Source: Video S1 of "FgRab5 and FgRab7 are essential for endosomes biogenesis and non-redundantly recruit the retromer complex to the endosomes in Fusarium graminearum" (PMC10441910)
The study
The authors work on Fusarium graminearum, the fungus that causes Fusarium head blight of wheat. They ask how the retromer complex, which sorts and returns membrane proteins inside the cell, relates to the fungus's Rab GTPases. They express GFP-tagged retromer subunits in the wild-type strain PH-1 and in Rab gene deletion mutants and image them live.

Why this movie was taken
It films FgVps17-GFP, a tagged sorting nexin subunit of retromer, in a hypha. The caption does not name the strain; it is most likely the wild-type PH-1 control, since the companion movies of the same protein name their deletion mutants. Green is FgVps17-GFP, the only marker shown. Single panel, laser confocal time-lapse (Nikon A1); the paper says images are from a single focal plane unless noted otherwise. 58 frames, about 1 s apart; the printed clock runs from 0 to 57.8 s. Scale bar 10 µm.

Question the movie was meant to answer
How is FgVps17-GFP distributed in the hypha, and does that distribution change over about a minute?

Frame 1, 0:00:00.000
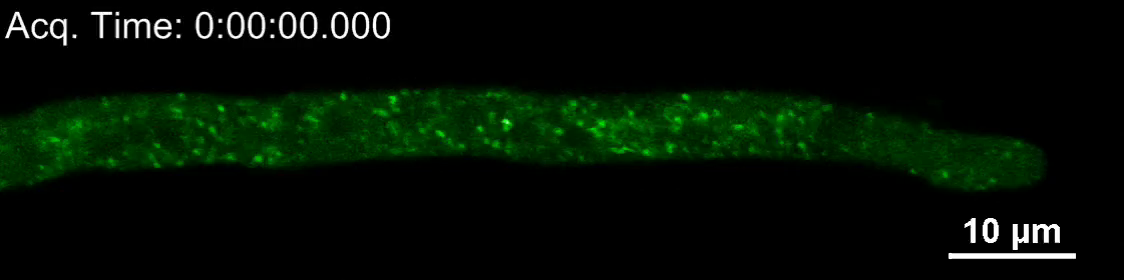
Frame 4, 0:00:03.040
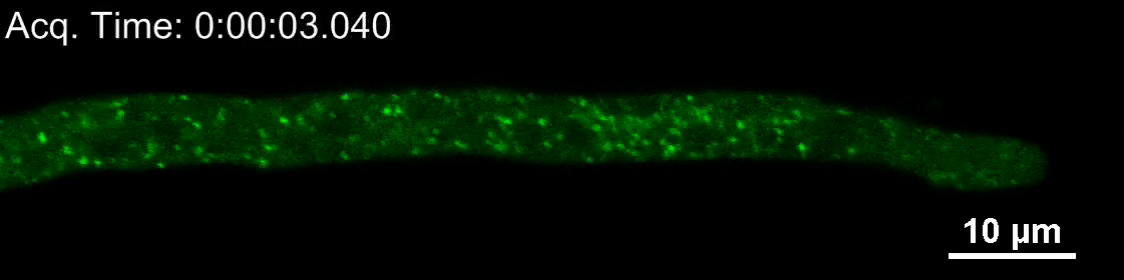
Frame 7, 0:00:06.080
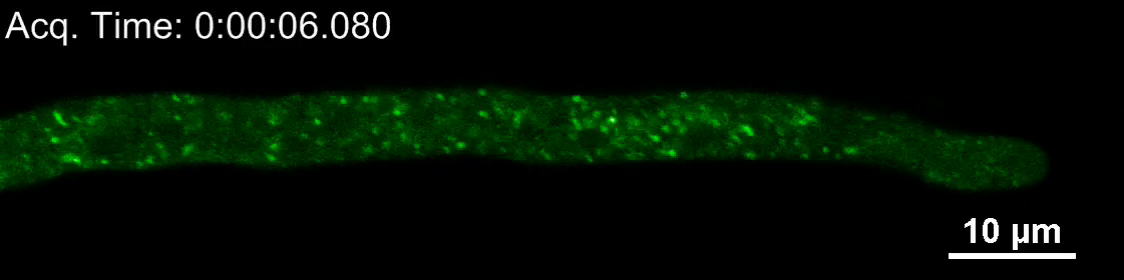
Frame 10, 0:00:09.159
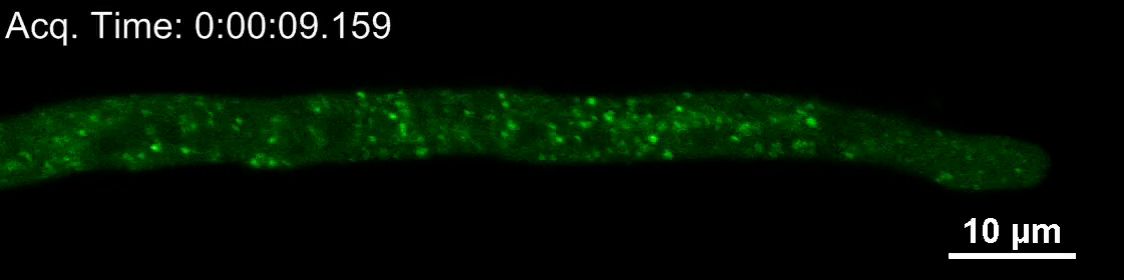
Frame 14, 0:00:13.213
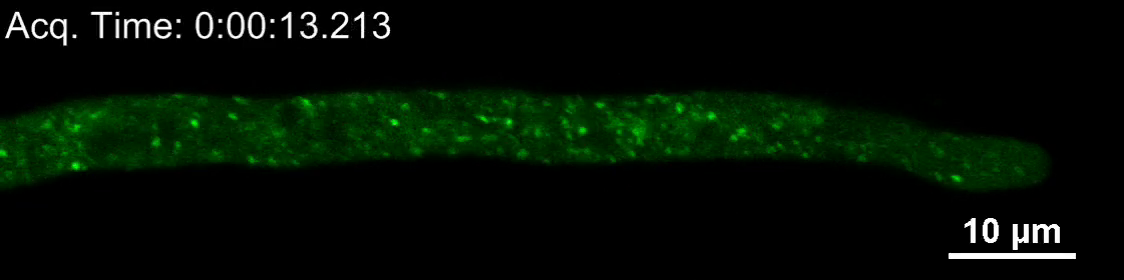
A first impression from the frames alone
A long-lived diffuse FgVps17 domain that may creep tipward with the dark body beside it. Seen in frames: a hazy, non-punctate area of FgVps17-GFP, roughly 2-3 µm across, recurs at this site in nearly every close-up from 0 to 57.8 s, while bright puncta around it turn over in seconds. By eye its centre ends about 1.5-2 µm closer to the tip, and the neighbouring dark body also shifts forward, so the two may move as one unit. The notes describe diffuse patches beside another dark body but do not treat this one as a minute-long structure. Inference: it could be a field of small vesicles or tubules, an organelle with weak membrane label, a vacuole lumen holding released GFP, or a nucleus containing cleaved GFP. It could also be a dense cytoplasmic pocket or out-of-focus endosomes. If it is a stable membrane reservoir, retromer would have a slow, organelle-associated pool besides the mobile puncta.

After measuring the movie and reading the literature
A hazy retromer-protein patch rides with the cytoplasm
In one growing fungal hypha, a hazy patch of the sorting protein Vps17 about 2-3 µm across lasts the whole minute and drifts slowly tipward, about as fast as the tip and the dark bodies around it; what the patch is made of is untested.

The identity of this patch cannot be settled here: there is one patch in one hypha, one focal plane, no second marker and no bleaching. What can be tested is whether it exists, lasts and moves.

It exists and lasts. With puncta removed, the haze is at least 1.3 times brighter than cytoplasm at the same depth in 58 of 58 frames, and a component of about 3-6 µm² is found in 58 of 58 time windows. It is brighter than 150 of 150 random static discs and brighter than its countable spots predict (63.6 against 49.4, residual SD 3.4). The site was chosen after seeing it, so these ranks describe it and are not significance tests.

The creep is real and mostly ordinary. The patch advances 0.7-1.4 µm depending on method, the dark body beside it about 1.6 µm and the growing tip 1.2 µm. Seven of seven tracked dark bodies move tipward, as do 12 of 13 freely searched image windows. Slow cytoplasmic advance is sufficient for the net drift. One result goes further: after removing the trend, patch and dark body still wobble together (r = 0.60, above 49 of 49 circular shifts, maximum 0.44). They share an edge, so tracking could cause this; local coupling is possible, attachment is not shown.

It is not the only such zone. Six other zones pass the same persistence threshold in this hypha, and enriched zones appear in five of five other movies, most similarly in FgVps17-GFP ΔFgrab7, although that threshold also catches dense puncta and low-contrast cytosol. With bright spots masked, the patch's fine texture correlates 0.21 after 1 s and 0.05 after 5 s. Five other enriched zones behave likewise (0.15-0.28 at 1 s), while five plain sites give 0.04-0.09. But the patch is only at the 65th percentile of 60 random sites, so the texture is typical of endosome-bearing cytoplasm and does not single it out.

My reading, about 60%, is a vesicle-rich pocket between dark bodies, carried by the cytoplasm. That the particles are endosomes is inference. The excess haze speaks against resolvable spots alone and leaves room for a discrete prevacuolar cluster. Neurospora's compartments are 1-3 µm, rearrange in seconds and move with bulk flow, and Rab7 rings cluster in the source's Fig. 4A. The lack of a ring shape, and enriched zones without FgRab7, count against this. A stable reservoir is unsupported: position can persist while contents exchange.

The passages of the paper read describe wild-type FgVps17 only as punctate, and none of its six figures plots such a patch.

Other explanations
(a) Discrete late-endosomal/prevacuolar vesicle cluster with weak Vps17 label, about 20%. For: size, excess haze, seconds-scale rearrangement, drift; mCherry-FgRab7 rings cluster in source Fig. 4A. Against: no ring or horseshoe; Rab7 clusters in Fig. 4A are not clearly filled with Vps17 haze; enriched zones persist in ΔFgrab7. (b) Out-of-focus endosomes or cell geometry alone, about 12%. For: single plane, cortical. Against: 1.3x or more over depth-matched discs in 58/58 frames. No z-stack, so undecided. (c) Nucleus or vacuole lumen with cleaved GFP, about 4%. Against: the other round bodies are darker than cytosol, and the patch is irregular with area varying about 2.4-fold. (d) Stable membrane reservoir or slow retromer pool attached to the dark body, about 4%. For: 58 s persistence, detrended r 0.60. Against: texture is mostly lost by 5 s; no exchange data. (e) Stage drift, bleaching or compression: rejected; structures move at different speeds and the cell wall outline stays in place.

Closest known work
Nearest opened paper: PMC10124863 (passages read), Neurospora prevacuolar compartments: 1-3 µm, Rab7/V-ATPase-positive clusters of about 250 nm vesicles/tubules that rearrange in seconds and move with bulk cytoplasmic flow. Same: size, rearrangement, drift. Differs: fungus, marker, clear ring/pouch shape. Left as new: only a single FgVps17-GFP haze patch, of unknown identity, in Fusarium. PMC4686016 (passages read): MoVps35-GFP puncta at or near vacuoles, microtubule-dependent; no haze patch in those passages. PMC8689521 (passages read): FgVps17-GFP punctate on early endosomes; no patch dynamics in those passages. PMC7814966 (not opened, abstract opening): MoVps35 recruited by MoYpt7. PMC4895713 (not opened, abstract opening): organelles drift poleward in Ustilago when endosome transport is abolished. PMC10441910 is the source.

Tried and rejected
Moving-window centroid gave a biased early position because the haze then extended across the hypha behind the dark body; fixed-band fits and a thresholded component were used and their spread reported. Temporal CV at fixed sites did not separate the patch (0.24) from controls (0.21-0.27). The first cross-movie map failed in the rab5 movies (mask caught scale-bar text); redone with background subtraction. Texture memory as a signature of the patch was rejected: it survives masking of bright spots and depends little on brightness (r = 0.20), but is typical of the hypha. The 10th-percentile map takes the best of several velocities and favours bright pixels, so it is comparative only.

